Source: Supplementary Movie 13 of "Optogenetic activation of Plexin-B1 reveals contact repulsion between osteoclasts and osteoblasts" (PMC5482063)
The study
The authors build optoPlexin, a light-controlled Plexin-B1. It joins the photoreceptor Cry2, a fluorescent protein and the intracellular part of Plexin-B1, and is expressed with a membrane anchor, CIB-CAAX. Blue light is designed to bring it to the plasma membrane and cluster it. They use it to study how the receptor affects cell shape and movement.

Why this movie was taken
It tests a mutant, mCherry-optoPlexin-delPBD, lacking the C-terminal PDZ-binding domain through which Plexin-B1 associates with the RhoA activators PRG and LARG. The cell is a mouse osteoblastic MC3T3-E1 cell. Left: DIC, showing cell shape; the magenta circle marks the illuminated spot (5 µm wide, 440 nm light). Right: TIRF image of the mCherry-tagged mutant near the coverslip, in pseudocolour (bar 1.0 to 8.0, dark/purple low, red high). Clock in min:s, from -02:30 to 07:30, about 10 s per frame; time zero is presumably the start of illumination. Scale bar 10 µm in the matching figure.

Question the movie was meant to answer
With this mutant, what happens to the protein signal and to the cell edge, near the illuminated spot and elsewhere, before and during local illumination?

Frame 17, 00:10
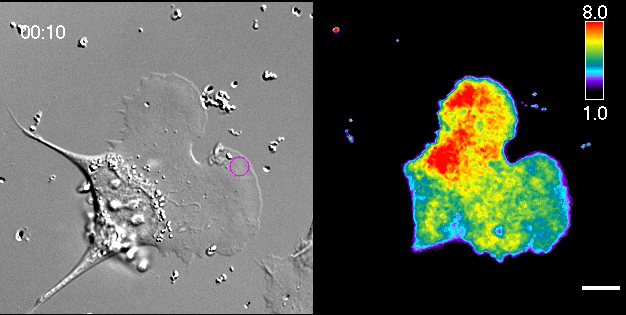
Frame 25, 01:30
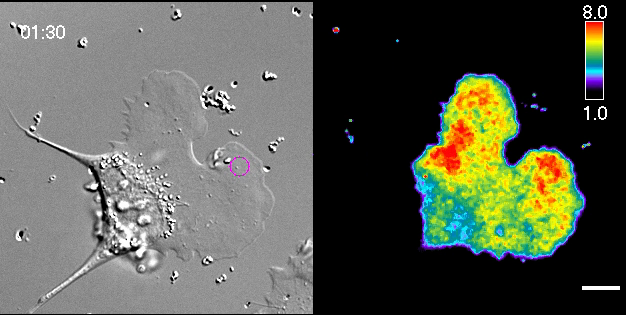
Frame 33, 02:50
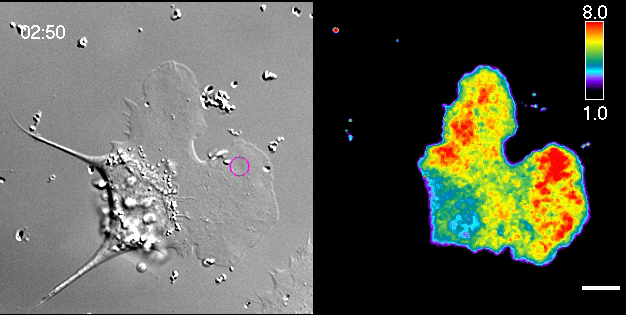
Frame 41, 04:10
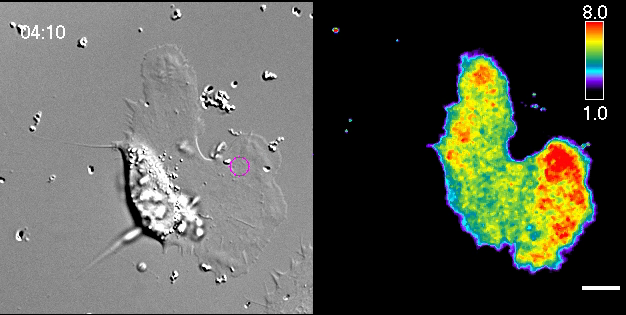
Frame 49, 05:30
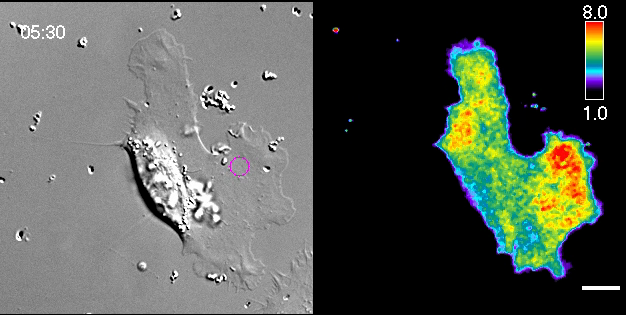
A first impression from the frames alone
A second mutant maximum appears far from the spot, in lamella that was among the dimmest before light. From about 01:40-02:50 the frames show strong patches in the far outer lobe, separated from the main patch by weaker signal. At light onset this area was one of the lowest in the lobe. Simple diffusion from the spot should give a smoothly falling gradient, not a second peak. Scattered light acting on a fresh cytosolic pool, trapping or clustering of drifting Cry2, local thickening of the lobe, or closer attachment to the glass could explain it (inference).

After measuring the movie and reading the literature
Far bright patch is real; cause untested
In one cell, switching on a small blue-light spot filled the whole lit lobe with the light-recruited protein and left a second, weaker bright patch about 16 µm away; it is real in the displayed images, but its cause cannot be tested here, and spread of the light switch over an uneven cell underside is the likeliest reading.

This is one event in one cell. The light-controlled plexin mutant is meant to gather where a 5 µm blue spot falls. Within two minutes it also fills the rest of the lobe, and a weaker second patch stands about 16 µm away.

The patch is real in the displayed data. The trough between the patches is slight until frame 27, roughly one unit deep out of seven from frame 28, and still present at frame 48. The far rim started dim, rose 1.5-1.6-fold, and lagged the spot by about half a minute. It remains after dividing by the pre-light rim. The first reader was right, though onset is nearer 02:00 than 01:40.

It is less special than it sounds. A second rim patch has the same gain. Averaging all pixels at each distance leaves a fall over 6-8 µm and then a plateau. The spot is clipped, so relative heights are unknown.

The cause is untested. A membrane or volume marker in this cell is lacking. Smooth diffusion alone fails: five of five simulated profiles fall steadily. My reading is that activated Cry2 spreads through the lobe and an uneven footprint on the glass shapes what TIRF shows. Patchiness of similar contrast exists in unlit regions and under whole-cell light. In one cell with a second protein, optoPlexin patches follow paxillin even with adhesions and edges removed, above a shift null in eight of eight frames for the whole cell, thinly in some, and in six of seven for the lit lobe.

The same analysis also went against me. The rim before light does not predict the rim after; the relation is negative, -0.59. The footprint must therefore have changed as the lobe advanced, or new lamella captured more protein. Mid-cell texture persisted poorly across onset, and DIC showed no thickening. I put the footprint reading at about 0.55 and preferential capture at 0.15-0.2.

Of four other locally lit movies, two have secondary patches (one present before light), one weak ones, one none. None is delPBD. A second delPBD cell, in Supplementary Fig 24, has a small far patch already brighter before light.

Fig 4b shows this cell without discussing distribution inside the lobe; Figs 5 and 7 measure area and PIP3. Poor confinement of Cry2/CIB1 is published, so the illuminated circle not being the activated area is not new. What is left is one uneven lobe.

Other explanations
- Smooth diffusion alone. For: distance-averaged fall then plateau. Against: all 5 simulated rim profiles are monotonic. About 0.03 as sole cause of the peak.
- Preferential capture, clustering or refilling in outer lamella that was dim before light. For: high gain exactly where the base was low at the rim (1.54-1.61); rim exceeds inner band at y=222-238 (6.9-7.0 against 5.9-6.1, frame 33). Against: no marker; base-versus-gain correlation (-0.78) is mathematically coupled; the rim ends (y=160, 196) have similar gain; patch is several µm wide, not punctate. About 0.2.
- Scattered or stray 440 nm light on a fresh cytosolic pool. For: lobe-wide filling. Against: delay grows with distance, unevenly; no reason for a local peak unless supply is uneven. About 0.3 as a contributor to filling, 0.1 as cause of the peak.
- Local thickening or closer attachment created by the advancing lobe. This is part of the footprint reading; not measured.
- Display or clipping artefact. Trough and far patch lie mostly below clipping. About 0.05.

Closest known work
Nearest opened: PMC7735757 (passages): after prolonged local illumination 'activated Cry2/CIB1 dimers penetrate the entire cell', reported from Benedetti 2018 (not opened). Same: loss of confinement. Left as new: only a local second maximum in one cell, cause untested.
- PMC6240110 (passages): CRY2 recruitment in TIRF follows the light with a 5 µm exponential tail from dimer diffusion, averaged HeLa cells on micropatterns. Differs: smooth tail; here a plateau beyond 20 µm.
- PMC5309899 (passages): local CRY2/CIBN RhoA activation; no spread described in the passages returned.
- PMC5482817 (passages): membrane-tethered CRY2 has higher local concentration and clusters more; nothing on a far second peak in the passages returned. Relevant to the clustering rival.
- PMC5601944 (search opening only).

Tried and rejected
- A frozen pre-light footprint at the rim: rejected, detrended r = -0.59.
- Simultaneous filling of near and far: rejected, far t50 is later.
- A match between the pre-light dim zone and the filled zone: not clean row by row.
- Base-versus-gain correlation: discounted as coupled.
- DIC thickening: uninformative, overall brightness flickers.
- First S20 correlation (0.51-0.78) included edges and adhesions; replaced by the masked test with a shift null.
- First simulation returned nothing; rerun on a coarser grid.
- S17 maximum at 21.8 µm is constant at 7.2 in every frame, likely part of the colour bar; not counted.

